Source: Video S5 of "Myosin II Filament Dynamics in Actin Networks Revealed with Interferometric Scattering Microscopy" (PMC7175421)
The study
The authors rebuild a minimal actin cortex from purified proteins, without cells. Chicken actin filaments are tethered by a linker protein (HKE) to a supported lipid bilayer on glass, and chicken muscle myosin II filaments are added. They ask how the behaviour of myosin filaments relates to the behaviour of the whole network.

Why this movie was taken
To follow one network over a long period, starting at 100 µM ATP, which the myosin uses up over time. Imaging is label-free interferometric scattering (iSCAT), so there are no fluorescent colours. Actin and myosin filaments both give negative (dark) contrast, and myosin, with more mass per length, gives the stronger signal; myosin filaments average about 0.5 µm long. The text suggests the 635-nm laser setup; any filtering of this file is not stated. Single panel; the printed clock runs from 0 to 1188 s over 100 frames, about 12 s apart. Scale bar 2 µm. Room temperature.

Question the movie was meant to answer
Does the organisation or motion of the network change over this period, and if so how and when?

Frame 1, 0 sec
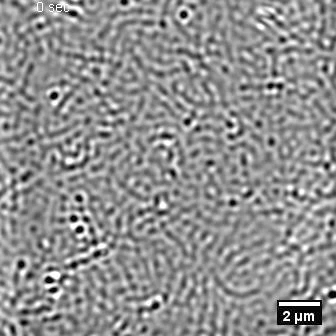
The purified cortex begins as a dispersed actin mesh, with no large actomyosin clusters or asters. Thin, weakly dark actin filaments run in many directions, some gently curved, while stronger dark spots and short rods are scattered among them. Many of these are probably myosin II filaments, whose greater mass per length scatters more light, though a compact spot could also be a protein aggregate. A few line up in a row several micrometres long, as if sharing an actin filament or thin bundle. The fine parallel ripples are partly interference fringes, so not every faint line is a filament.

HKE tethers hold the actin close to the fluid bilayer, where filaments can still slide and bend. Each bipolar myosin filament carries many heads that bind actin, pull and then release when ATP binds. Other work shows that with ample ATP, muscle myosin heads spend little of their cycle attached; as ATP falls, they stay bound longer, so a myosin filament can grip several actin filaments and both pull and crosslink them.

The experiment lets myosin spend its own 100 µM ATP, testing whether that shift reorganises the network. One frame cannot show whether the motors are moving yet; it sets the uncontracted baseline.

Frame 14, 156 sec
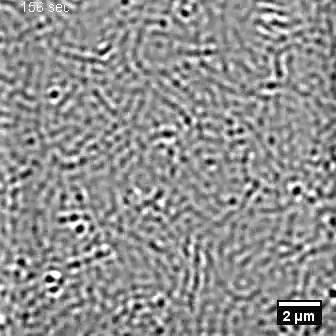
The network is remodelling locally, but it is not contracting. Actin bends and shifts while the mesh as a whole stays spread out, as expected if ATP is still plentiful and myosin heads let go quickly. Below the centre, a filament that looks nearly straight at 24-48 s is kinked by 72 s and broadly curved by 108 s. Beside it, a group of roughly parallel filaments appears and persists, perhaps an early loose bundle, although side fringes exaggerate the number of strands. Near the lower edge, a short dark rod extends into a curved track several micrometres long, then breaks up into spots, so associations there are reversible.

Other parts hold still: several compact spots and the oblique row barely move, which rules out whole-field drift. The spots are probably myosin or aggregates stuck to the surface, and the row a well-anchored actomyosin track. A strong new spot at the right by 132 s could have landed from solution or slid in; 12 s sampling cannot tell, nor separate motor pulling from thermal bending.

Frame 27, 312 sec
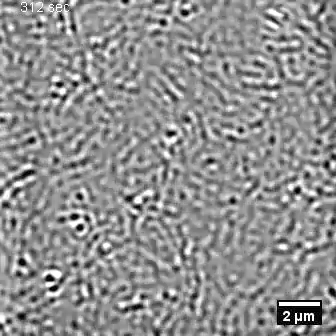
The network keeps exchanging its connections without contracting: actomyosin tracks come apart in some places while others assemble, and the mesh stays spread out. The oblique row I called well anchored bends at 180 s, breaks by 192 s and is largely gone by 240 s, so it was a transient association, not a fixed track. The loose parallel group below the centre lasts longer, then thins between 264 and 312 s. Just left of centre, several short segments gather by 204-216 s into a knot with strong dark rods, which tightens by 264-288 s and then partly loosens. Toward the upper right, more short, roughly parallel filaments lie together by 312 s.

The pace is steady and slow: about two minutes pass before the pattern has lost roughly half of its resemblance to itself. Most compact spots, including the trio at the left, stay put throughout, so the actin is rearranging around stuck material. Myosin probably pulls and lets go repeatedly here, the reversibility expected while ATP lasts; thermal bending and filaments landing or leaving could contribute. Nothing yet indicates a lasting switch to crosslinking.

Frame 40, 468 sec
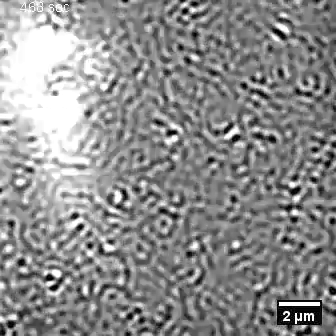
The network is still exchanging connections rather than contracting, but that slow exchange is interrupted by one abrupt change. Between 396 and 408 s the actin mesh rearranges across the whole field about as much as it did over the previous two minutes, while stuck spots hold position. The first out-of-focus flare appears at the left in the same step, so a disturbance from the solution, or a pause in recording that the clock does not show, could explain it as well as a burst of motor activity.

Strong-scattering material keeps gathering at the same sites. Right of the central stationary spot, a site that has carried a few close spots since the start becomes a compact ring with rods beside it by 348-360 s, and still holds several dark rods at 468 s. The knot left of centre opens into a bent row near 384 s, then tightens into a small curl. In the upper right, the parallel filaments give way to a long shallow arc by 360-384 s, and only separate short rods remain by 468 s.

These rods are probably myosin filaments gathering where they grip several actins, which longer attachment as ATP falls would favour; new myosin landing could look the same. The flare, larger at 468 s, is probably a particle overhead, not contraction, and it hides the mesh there.

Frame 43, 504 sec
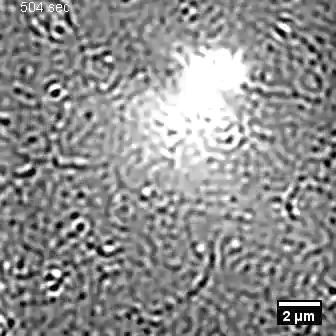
The network is still trading connections without contracting. As the flare leaves the left side, it uncovers a spread-out mesh with a compact strong spot and a horizontal actomyosin track, which supports an out-of-focus object rather than a collapse of the actin. By 504 s the flare, or another like it, lies over the centre and limits what can be read there.

Actin stays mobile around these sites. An arc rising from the right end of the left track at 492 s is gone by 504 s, leaving the track straighter. At lower centre, short segments give way to a continuous curved filament or thin bundle about 3 µm long by 504 s, and at the right a bent chain of strong scatterers forms by 492 s and persists. The small curl left of centre has loosened, so that grouping was reversible, while the stuck trio at lower left holds still.

Myosin is probably still releasing actin as well as pulling it, though thermal motion and landing filaments could contribute.

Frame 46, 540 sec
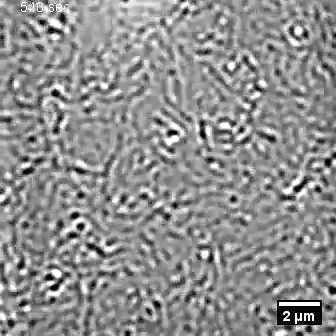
The network is still exchanging connections rather than contracting, but it now does so faster: each 12 s step changes the visible mesh about as much as 36-48 s did before 400 s. As the out-of-focus flare clears, it uncovers a spread-out central mesh with long, faint actin filaments running between the groups of strong scatterers, so nothing collapsed beneath it. The cluster right of the central stationary spot, a site occupied since the start, persists while its members keep rearranging. On its left side, two dark spots at 528 s give way to a single upright rod just under 1 µm long by 540 s, probably one myosin filament turning or two lining up along an actin.

Elsewhere, associations are shorter-lived. The curved filament at lower centre weakens by 516 s and has broken into fragments by 528 s. The bent chain at the right branches, then becomes an oblique rod, while the left track bends to meet a filament rising from its right end. The lower-left trio stays fixed.

Myosin groups thus probably persist while swapping actin partners. Heads still release, but slightly longer attachment as ATP falls may let more filaments pull at once, although thermal motion may contribute.

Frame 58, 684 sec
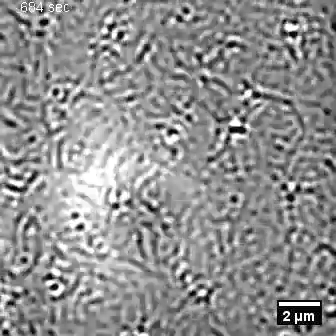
Myosin-rich material is beginning to gather into fewer, stronger junctions, although the mesh as a whole has not contracted, and rearrangement keeps speeding up: by 636-684 s, each 12 s step changes the mesh about as much as one to two minutes did at the start. The long-lived cluster right of the central stationary spot is a chain of spots at 564 s and compacts by 588 s. After rearranging, it holds the strongest rod nearby by 684 s, with filaments reaching outward from it. Above it, a nearly straight track at 612 s becomes a bent filament leaving a second junction by 684 s. At the right, the oblique rod spreads into a row, then forms a compact node with short arms by 660 s.

Probably several myosins are stacking where actins meet and gripping longer as ATP falls, so more of them pull at once and draw filaments in locally; newly landed myosin could add to this. Release continues, since the left track stretches obliquely by 612 s and then comes apart. The three original lower-left spots hold still, although a weaker rod beside them fades by about 588 s. Another out-of-focus flare obscures the left-central mesh at 684 s.

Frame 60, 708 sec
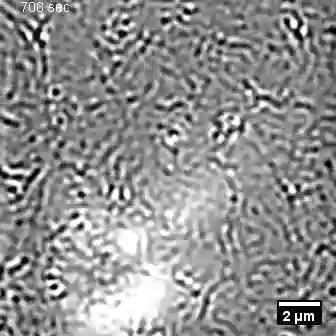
The myosin-rich junctions are still reversible: one loosens while another assembles, and the mesh stays spread out. The long-lived cluster right of the central stationary spot keeps its strong rod at 696 s, but by 708 s it has opened into a ring-like group of smaller spots about 1.5 µm across. The junction above it loses its long curved extension by 696 s and is left with a short, kinked filament. The right-hand node spreads into a shallow V, then weakens. In the upper left corner, however, separate spots give way by 708 s to a strong Y-shaped junction with filament arms.

Myosin probably still releases and regrips actin at these sites, so the gathering I described at 684 s is not yet a one-way trend. Reorientation, or exchange with solution, could also break up a rod's signal. The flare's move to lower centre uncovers a spread-out left-central mesh, again arguing against collapse.

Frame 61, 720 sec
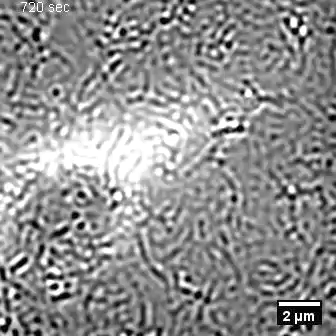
The myosin-rich junctions are still being taken apart and rebuilt within single 12 s steps, with the mesh around them spread out. The long-lived cluster right of centre closes from its loose ring into a nearly straight row of strong scatterers about 1.4 µm long, so at 708 s its members had spread out rather than dispersed. Probably several myosin filaments have lined up along a shared actin or thin bundle. The right-hand node, which I had called weakening, now has short arms reaching out several ways, and at lower centre the curved filament gives way to a small junction of spots and short arms.

The upper-left Y comes apart, leaving one compact strong spot and broken arms, so it was brief. Heads are therefore probably still releasing, although thermal motion or exchange with solution could contribute.

The flare now hides the left-central mesh, but lower down it uncovers an extended filament about 2 µm long, not collapsed actin.

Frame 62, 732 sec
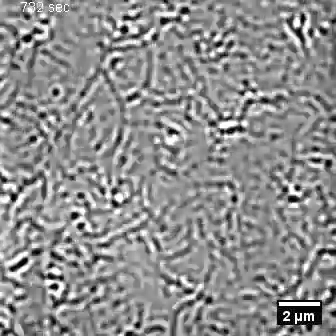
The network is still swapping connections and has not contracted as a whole, but more of its junctions are now joined by continuous actin tracks. The long-lived cluster right of centre has tightened from a row of about 1.4 µm to a rod nearer 1 µm, and a bent track now links its right end to the junction above. The right-hand node has drawn in too, from several arms to three close spots. Probably myosins there are sliding along shared actin and gathering where filaments cross, though reorientation or exchange with solution could look similar.

With the flare gone, the left-central mesh is spread out, with long filaments meeting in an inverted V above it. Lower centre gains a curved arm, while the 2 µm filament just uncovered is already reduced to a short piece, so release continues. The upper-left junction is partly rebuilt, so that site recurs rather than simply dissolving. The lower-left trio stays fixed.

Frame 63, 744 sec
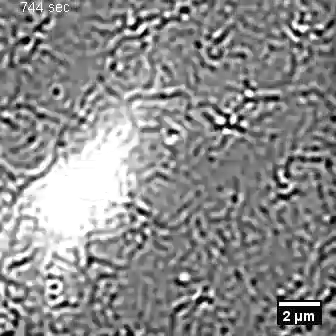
The myosin-rich junctions are becoming branched and linked by actin, and a first clear patch is opening: beside the isolated upper-left spot, between the upper-left and upper-centre junctions, the mesh has been thinning since about 600 s and is now less than half as strong as it was. Motion has quickened further, since each 12 s step now changes the pattern about as much as two to four minutes did at the start.

The long-lived cluster right of centre opens from a compact rod into an X-shaped junction with arms pointing several ways, one toward the junction above, which now carries a straight rod about 1.4 µm long. At the right, the node's three spots give way to an S-shaped chain that joins the horizontal track above it. Probably bipolar myosins there grip several actins at once and pull them into shared crossings, taking filaments out of the patch; reorientation, newly landed filaments or loss of actin to solution could contribute.

Release continues: the upper-right Y loses its stem, and the lower-centre chain of spots thins to a compact spot and a short-armed junction. The tightening I noted at 732 s was therefore brief. The central stationary spot has not moved, so this is not drift. The flare is back over the left-central mesh and hides the lower-left trio.

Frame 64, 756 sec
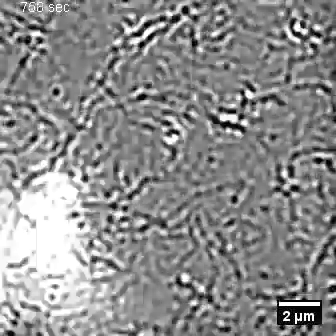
Actin and myosin are lining up into longer shared tracks, while the junctions keep rearranging and most of the mesh stays spread out. In the upper centre, the broken curved track becomes two strong parallel strands about 3 µm long along the edge of the thinning patch, and a chain of segments continues from them toward the left side. Myosin probably bridges neighbouring actins and draws them into loose bundles, although side fringes can imitate a second strand and filaments may have landed.

The long-lived cluster right of centre loses its X shape and becomes two close, nearly parallel rods, the longer about 1.6 µm, still beside the junction above. That junction's straight rod bends, and a thin filament now links it to the track at the right edge. The right-hand node's S-shaped chain breaks into a tight group of spots, so its members probably swapped or released actin partners.

The central stationary spot holds its place, ruling out drift, and the departing flare uncovers dispersed short tracks, not collapsed actin.

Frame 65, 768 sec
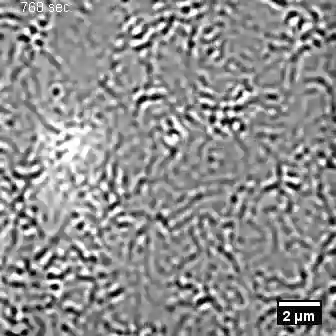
The aligned tracks prove short-lived, and most of the network is again swapping connections, yet the clear patch beside the isolated upper-left spot does not refill. The two parallel strands in the upper centre break within one 12 s step into short, staggered rods, and the chain leading from them toward the left side largely disappears, so the loose bundling I described at 756 s was not a stable switch. The long-lived cluster right of centre changes from two rods into a tight array of spots that runs into the junction above, whose thin link to the right-edge track is now broken, leaving a separate short rod. Myosins there are probably releasing and regripping different actins while staying together, though thermal motion or exchange with solution could contribute. Local loss of mesh can therefore last even though single links do not.

Assembly continues nearby: the right-hand node extends short arms again, and a rod left of the central stationary spot strengthens to about 1.4 µm. The receding flare uncovers many dispersed short rods at lower left, not collapsed actin; two fixed spots there rule out drift.

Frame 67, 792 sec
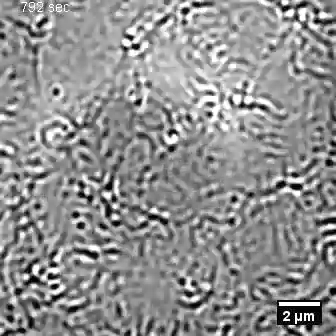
Myosin-rich material is again lining up into chains that link neighbouring sites, but older links dissolve just as quickly. At the right, the node's short arms give way to two strong spots on a nearly continuous track about 4 µm long, running out both sides. The long-lived cluster right of the central stationary spot goes from an array of spots to a compact group at 780 s, then sends a bent track about 1 µm or more to the right. In the upper left, the spots rebuild a Y with a long stem, so that site has now re-formed repeatedly.

Probably myosins there are regripping actins and drawing them into line, though landing filaments could contribute. Release continues: the 1.4 µm rod left of the stationary spot turns upright and is reduced to spots, and the long parallel filaments below centre are gone. The flare's departure uncovers a branched chain of strong scatterers at left-centre, beside a fixed pair; when it formed is hidden.

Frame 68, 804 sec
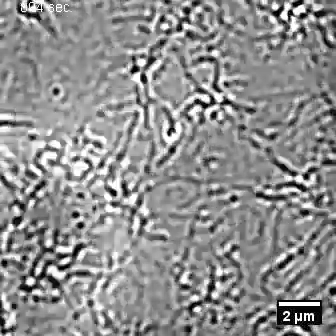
The network is pulling into a coarser pattern in the largest 12 s rearrangement so far: it changes more between 792 and 804 s than it did over the first six minutes. Myosin-rich junctions are now joined by multi-micron tracks, with sparser patches between them. The long-lived cluster right of centre becomes a hub with arms in several directions. One broken chain of rods runs about 5 µm to the right-hand node, whose two spots have given way to several curved strands. The upper-centre junction sends a track about 2.5 µm down toward the left-centre group, and short rods at lower left thicken into a branched cluster. The upper-left Y shifts by about 1 µm to the edge of the field, leaving only a faint thread of its stem, so it was probably pulled by actin beyond the view.

Probably more myosin heads are staying attached as ATP falls, so each filament holds several actins and tension passes between junctions. In a similar membrane-bound cortex with ATP held constant, muscle myosin remodelled actin only at 0.1-1 µM ATP, not at 10-100 µM (PMC3545444). A pause in recording would also enlarge one step, and earlier links were brief, so one step does not establish a lasting switch.

Release continues, as the left-centre chain breaks into separate rods. The fixed pair beside it and the isolated upper-left spot have not moved, so this is not drift.

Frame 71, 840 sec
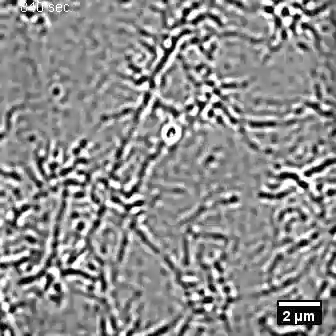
The network is now contracting locally into star-shaped junctions joined by taut actomyosin tracks, and this pattern builds over three successive 12 s steps instead of dissolving. This strengthens the case for the switch I hesitated over at 804 s. The upper-centre junction becomes part of a nearly straight track about 8 µm long, running down to the left-centre group. A second track, faint at 816 s, strengthens and joins that group to lower centre, where scattered spots draw into a tighter cluster. At left, a track about 3.5 µm long forms by 828 s and meets the branched junction below by 840 s.

Probably falling ATP leaves more myosin heads attached, so the filaments crosslink actin while the remaining strokes pull it straight and clear the patches between junctions. Landing filaments could add to the tracks.

Some links still fail: the chain between the hub right of centre and the right-hand node breaks, even as that node's strands thicken into an X. The fixed pair and isolated upper-left spot rule out drift.

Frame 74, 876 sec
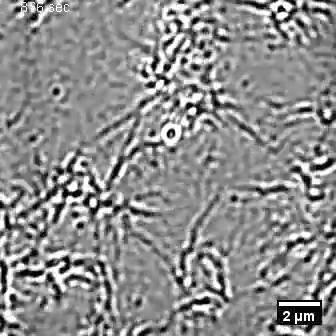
Contraction is now going beyond tracks: the network is drawing its actomyosin into dense clumps and leaving emptier patches between them. The 8 µm upper-centre track holds through 852 s, but by 864 s its upper half has given way to crowded short rods and spots, which by 876 s run into the hub right of centre. At left, the vertical track fragments by 852 s and is gone by 864 s, opening a gap while the branched group above it tightens into compact junctions with radiating arms. Their bright centres probably mark thick, stacked material that alters the interference contrast.

Probably myosins that stay attached longer pull crosslinked actin inward until weaker links slip or break, so I overstated the tracks' stability at 840 s.

New connections still form: a curved track about 4 µm long rises from lower centre by 852 s, reaching toward the right-hand node, while the link from left-centre to lower centre fades. The fixed pair and isolated upper-left spot stay put, so this is not drift.

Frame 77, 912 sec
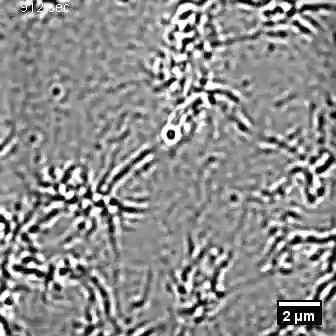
The network is completing its break-up into separate contracted clumps: links between them thin and fail while their ends gather into asters. The curved track I described rising from lower centre weakens step by step, is faint and wavy by 900 s, and leaves a stub under 1 µm by 912 s. The slack suggests it lost tension before its actin was reeled in or released. The link from left-centre also disappears, and the isolated lower-centre loop crumples into a dense group of spots and short rods.

The left-centre group sharpens into an aster, with an arm about 3 µm long toward the central stationary spot, short arms to the right and a new one about 2 µm long pointing down. Myosin probably gathers and crosslinks filaments at its core.

Contraction is not yet arrested: a track joins the hub to the right-hand node by 900 s, then gaps, and a filament now links the upper clump to the upper-right cluster. The stationary spots have not moved, so this is not drift.

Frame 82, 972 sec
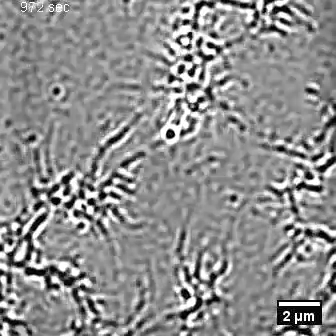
The network now holds its clumped layout while the clumps mature into asters: the cores stay put for a minute, and mainly their arms and links change. Motion is slowing, because a 12 s step now alters the pattern about as little as 24 s did at the start. The left-centre aster spreads a fan of about half a dozen short arms on its right side by 936-948 s, as its long arm toward the stationary spot breaks into shorter rods. The upper clump tightens into a bristling column, and lower centre opens from a tangle into a small aster with upward arms by 936 s. In simulated actomyosin networks, motors walking toward actin barbed ends sort filaments into asters with barbed ends gathered at the core (PMC6171965); that is probably happening here, though polarity is not visible.

I overstated the break-up at 912 s, because links still form. A thick rod joins the left-centre aster to the left-edge group by 948 s and lasts, and a kinked arm about 3.5 µm long reaches toward the upper clump by 960 s. A faint hub-to-right-node track appears at 948-960 s, then gaps. Heads therefore probably still cycle, within an increasingly crosslinked framework.

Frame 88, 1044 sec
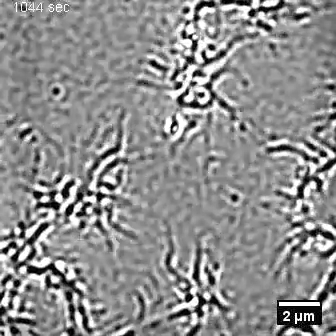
The network keeps its aster layout and now mostly reshapes it from within, with large gaps still separating the clumps. Motion has dropped below its starting level: a 12 s step now changes the pattern slightly less than it did in the first minutes. Several thick structures persist through every step, including the rod joining the left-centre aster to the left-edge group and the branched chain below it. Myosin heads there probably stay bound long enough to act largely as crosslinkers.

Arms remain mobile, so motion has not stopped. The left-centre aster's right-hand fan shortens and curls inward. Its kinked arm reaches toward the upper clump at 984-996 s, then swings more upright without holding a link. Lower centre sharpens into a star with arms on several sides, one of which reaches faintly toward an isolated spot at 984-1008 s and is lost by 1020 s. The upper clump's oblique track toward the upper-right cluster strengthens by 1020 s and lasts. Residual pulling probably reorients filaments around these cores, with thermal bending adding to it.

The strong spot at the upper clump's lower tip, probably my "stationary" central spot, shifts about 0.4 µm toward the clump and elongates by 1020 s, so it is not permanently fixed. The isolated upper-left spot still rules out drift.

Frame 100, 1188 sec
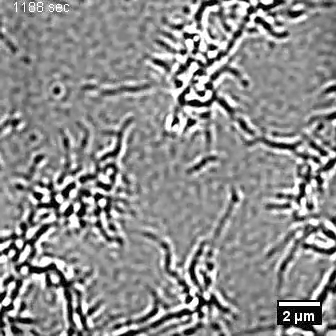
The network is settling into near-arrest: aster cores hold their places, arms that were faint or swinging become steadier, and after about 1104 s consecutive frames are almost identical. A track extends across the old gap between the upper clump and the right-hand node from 1068 s and is continuous by 1152 s. Lower centre rejoins an isolated spot through a filament about 2.3 µm long that appears at 1068 s and darkens afterwards, yet the spot is not drawn in. In the gap, a loose filament settles by 1116 s and then barely changes.

With ATP probably near exhaustion, myosin heads would stay locked on actin in rigor, crosslinking it and damping its motion without pulling; in a similar membrane-bound cortex, remodelling is absent without ATP (PMC3545444). New filaments or myosin settling from solution could also darken the arms, and myosin sliding along a steady arm could be missed at 12 s per frame; ATP itself is not measured.

Arrest is not total: the upper clump's left arm, now the most mobile part, wavers and then straightens, and the right-hand node gains a second lower arm. Overall, slow reversible exchange sped up and gave way to contraction around 804-912 s, then to asters that have nearly stopped moving by 1188 s.

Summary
Tethered actin filaments slide and bend on a fluid bilayer while bipolar myosin filaments grip, pull and release them. From 0 to about 396 s, actin stays a dispersed mesh that rearranges slowly, taking about two minutes to lose half of its pattern. One abrupt rearrangement follows at 396-408 s. Exchange then speeds up, until by about 744-792 s each 12 s step changes the network as much as some four minutes did at first. Junctions branch, link and come apart, and a first clear patch opens at upper left between about 600 and 780 s. The largest single change comes at 804 s. At 804-840 s actomyosin aligns into tracks up to about 8 µm long, and by 876-912 s many of these break and draw into dense clumps. The clumps mature into asters, whose arms change progressively less until 1188 s. Falling ATP probably drives this. In a similar membrane-bound cortex with ATP held constant, muscle myosin remodelled actin at 0.1-1 µM ATP, but not at 10-100 µM or without ATP (PMC3545444). Longer attachment would first let more filaments pull, then lock them in rigor. ATP was not measured here.

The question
Yes, both organisation and motion change, and the movie shows this clearly. The frames at 0 and 540 s show dispersed actin, those at 744 s branched but reversible junctions, at 840 s long shared tracks, and at 1188 s asters with large gaps. Contraction falls mainly at about 804-912 s. Motion does not simply decline: it is slow, accelerates from about 400-500 s, is fastest near 744-804 s, then slows to near-arrest after about 1104 s. Fixed spots limit drift to about 0.2 µm in 20 min. The cause is answered only partly. The rise and fall of motion fits ATP passing through a permissive range, but there is no ATP readout or ATP-resupplied control. Flares and 12 s sampling hide some steps, and the jumps at 408 and 804 s could include pauses in recording.

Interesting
1. Some early sites may seed asters. The site right of centre, occupied by strong scatterers since 0 s, merged into the upper clump. The recurring upper-left junction instead shifted about 1 µm to the field edge at 804 s and faded from view by about 948 s, so its fate is unknown. Local myosin number or actin polarity could decide. Low confidence; test with labelled myosin, polarity markers, a wider field and repeats.

2. Contraction stays local, and pinned sites seem to resist it. The isolated spot above lower centre hardly moves from 0 to 1188 s, even with a filament reaching it from 1068 s. Surface adhesion or rigor could hold it, or the filament may carry no tension. Moderate confidence in the observation, low in the cause; vary HKE density and cut the filament with a laser.

3. A still framework need not mean idle myosin. In a much faster movie of a contracted network from the same study, short rods still change place around a cluster within seconds, and here the filament to the isolated spot darkens while cores barely move. Low confidence, since that network's ATP level is not known here and contrast also depends on height and filtering. Faster imaging at 1188 s, washing out free protein and adding ATP back would separate continued traffic or recruitment from rigor.

